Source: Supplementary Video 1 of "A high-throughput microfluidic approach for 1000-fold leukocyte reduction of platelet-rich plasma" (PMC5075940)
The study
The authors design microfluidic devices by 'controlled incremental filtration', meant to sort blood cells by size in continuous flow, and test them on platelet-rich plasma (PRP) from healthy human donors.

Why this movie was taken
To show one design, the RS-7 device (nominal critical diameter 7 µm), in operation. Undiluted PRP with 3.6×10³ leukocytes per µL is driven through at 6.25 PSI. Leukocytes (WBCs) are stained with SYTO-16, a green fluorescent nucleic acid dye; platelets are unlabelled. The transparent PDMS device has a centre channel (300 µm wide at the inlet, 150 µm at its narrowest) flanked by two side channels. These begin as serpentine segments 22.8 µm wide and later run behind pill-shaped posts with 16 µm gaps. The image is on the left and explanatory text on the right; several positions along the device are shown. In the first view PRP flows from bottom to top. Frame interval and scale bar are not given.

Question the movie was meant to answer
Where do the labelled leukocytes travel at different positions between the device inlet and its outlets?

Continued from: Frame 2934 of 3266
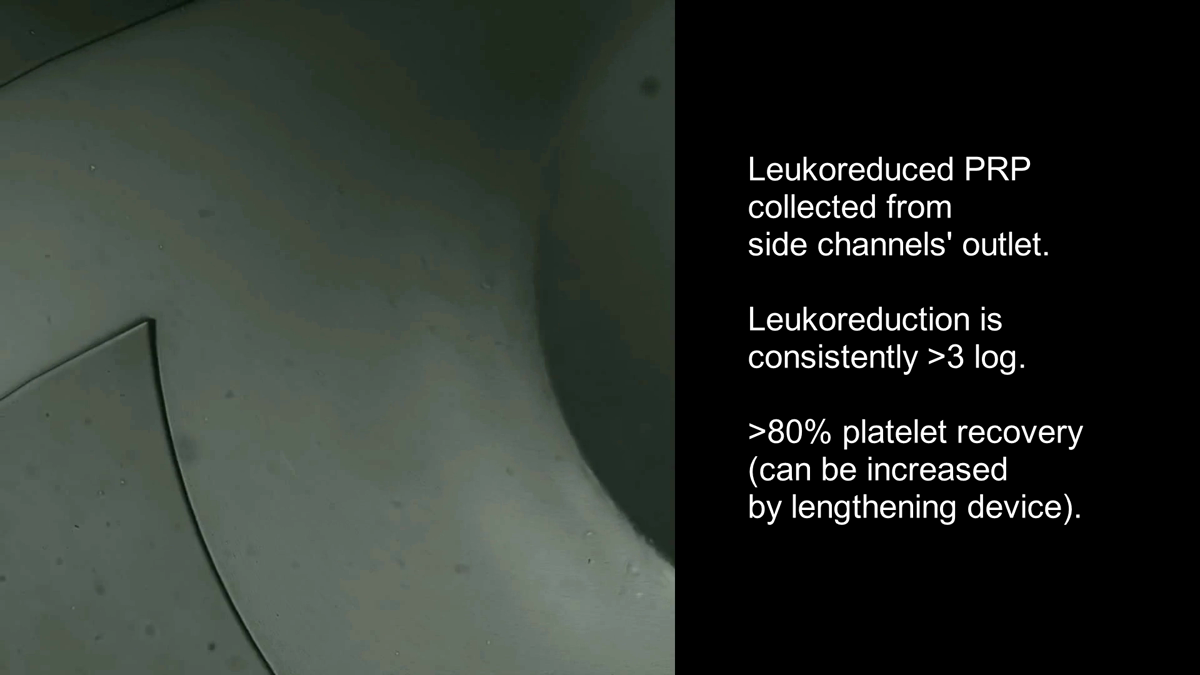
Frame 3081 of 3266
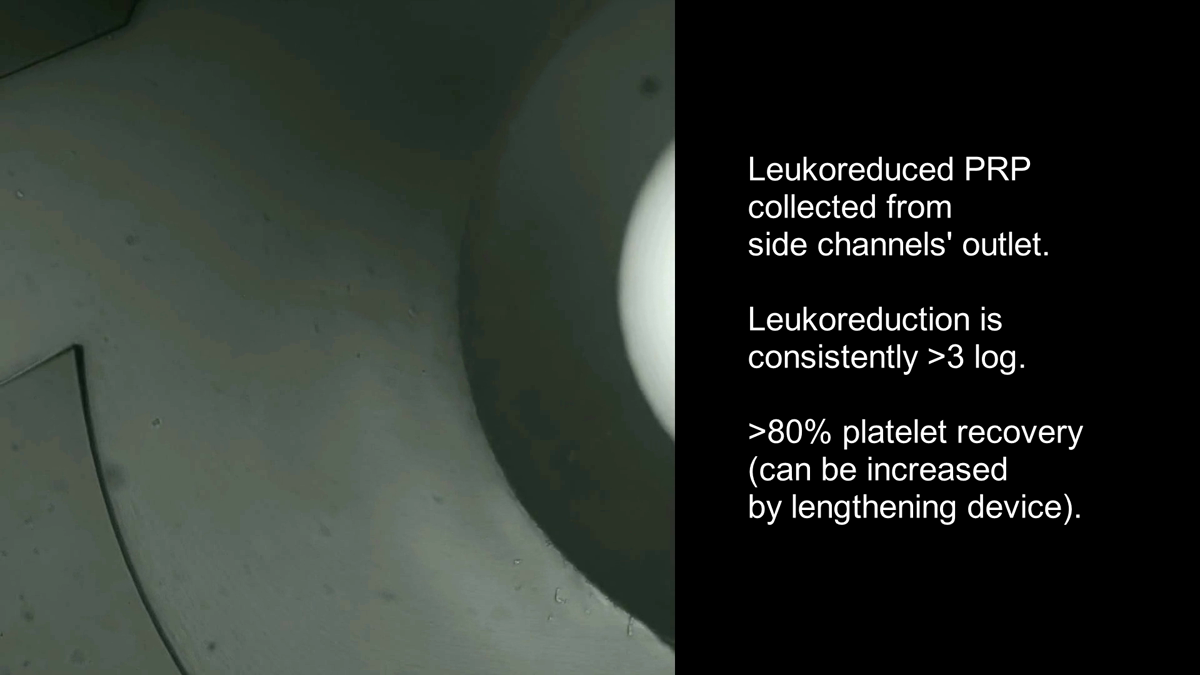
The collected plasma keeps delivering rare labelled cells to its port, one at a time, and sorting does not visibly change. The view holds still, shifts once back toward the port, then holds again. During both pauses small dashes travel toward the port while the specks around them stay fixed: one near the rim before the shift, another running straight over the rim (2971–2983), and at least two more after it (about 3013–3055). Their steady motion from image to image rules out noise. They are fainter than the retained cells, so they may be small or weakly stained leukocytes, or occasional stained platelet clumps.

There is still no SYTO-16 stream, whereas the leukocyte outlet held more than 200 labelled objects in part of a single view. At the stated figures, leukocytes should be at least about 15,000 times scarcer per volume here than there, so this contrast is expected, though not measured.

In transfusion practice, removing leukocytes from blood components lowers the risk of fever reactions, HLA immunization and cytomegalovirus transmission (PMC2847337), which is why even rare escapes matter. Platelet recovery remains untested by these images.

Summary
Human platelet-rich plasma is sorted by size in continuous flow. At each opening, a thin layer of plasma leaves the centre channel; in this family of devices the fraction of flow taken per gap, not the gap width, sets the cutoff (PMC9376077). Platelets are small enough to follow that layer; a larger leukocyte's centre probably stays outside it, so the cell is carried past gaps wide enough to admit it.

No frame interval is given, so times are frame numbers. Near the inlet (1–190), SYTO-16-labelled leukocytes streaked across most of the centre channel, with the strongest lane beside one wall; the third leg looked much the same. In the fifth leg (638–820) they were strongest beside both post rows, as expected when withdrawals shift streamlines outward. In the seventh leg (949–1184), whose centre channel is no narrower than the fifth, they were crowded along both rows, and the moving scan resolved these bright borders into separate cells in transit (1569–1891). They emptied into their own outlet as two dense sectors (2283–2402). The side outlet carried only single labelled cells (2863–3265). Differences along the device reflect position, since sorting looked steady at each stop.

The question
Nearly all labelled leukocytes stay in the centre channel from inlet to outlet. They begin spread across its width with one stronger wall lane (frames 1–190), become enriched beside both post rows (813, 949–1184), and leave through the central outlet (2283–2402). No labelled cell was seen in the final leg's side channels before the exit (949–1267).

A few do reach the side path. One, then a second, passed in a side channel at the exit (2089–2113); a bright cell followed the side channel's end wall toward its outlet (2449–2473); and at least seven moving labelled bodies crossed the side-outlet chamber (2863–3265). Most are probably escaped leukocytes. This fits a small residue but does not test the stated 15-fold concentration, >3-log reduction or >80% platelet recovery, because cells were not counted and platelets were not resolved.

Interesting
Leukocytes collect in two edge lanes, which persist past the posts and leave a midline wedge with about half as many cells at the outlet (949–2402). I am fairly sure of the lanes, although slow flow at the wall makes edge cells look brighter. Repeated close passage along posts might activate granulocytes, which is a guess; a related device reported minimal leukocyte activation (PMC9376077). Compare CD11b and CD62L before and after sorting, with an unsorted flow control.

Large bright bodies recur at the outlet mouth and in the wedge, where they are about twice as common among labelled objects as in the neighbouring sectors (2371–2402). They may be leukocyte clumps, perhaps with platelets attached, which would also cost platelet recovery. Confidence is moderate to low, since glare and overlap enlarge cells. Stain CD45 and CD41, and compare input with outlet, with and without a chelator such as EDTA.

Labelled bodies travel through the side channel and its outlet (2089–2113, 2449–2473, 2863–3265). Confidence is high that they move with the flow, and moderate that they are leukocytes, perhaps small lymphocytes near the 7 µm cutoff; the faintest could be stained platelet clumps. Count and type CD45-positive cells in the side outlet by flow cytometry, alongside nuclear-stained imaging without transmitted light.

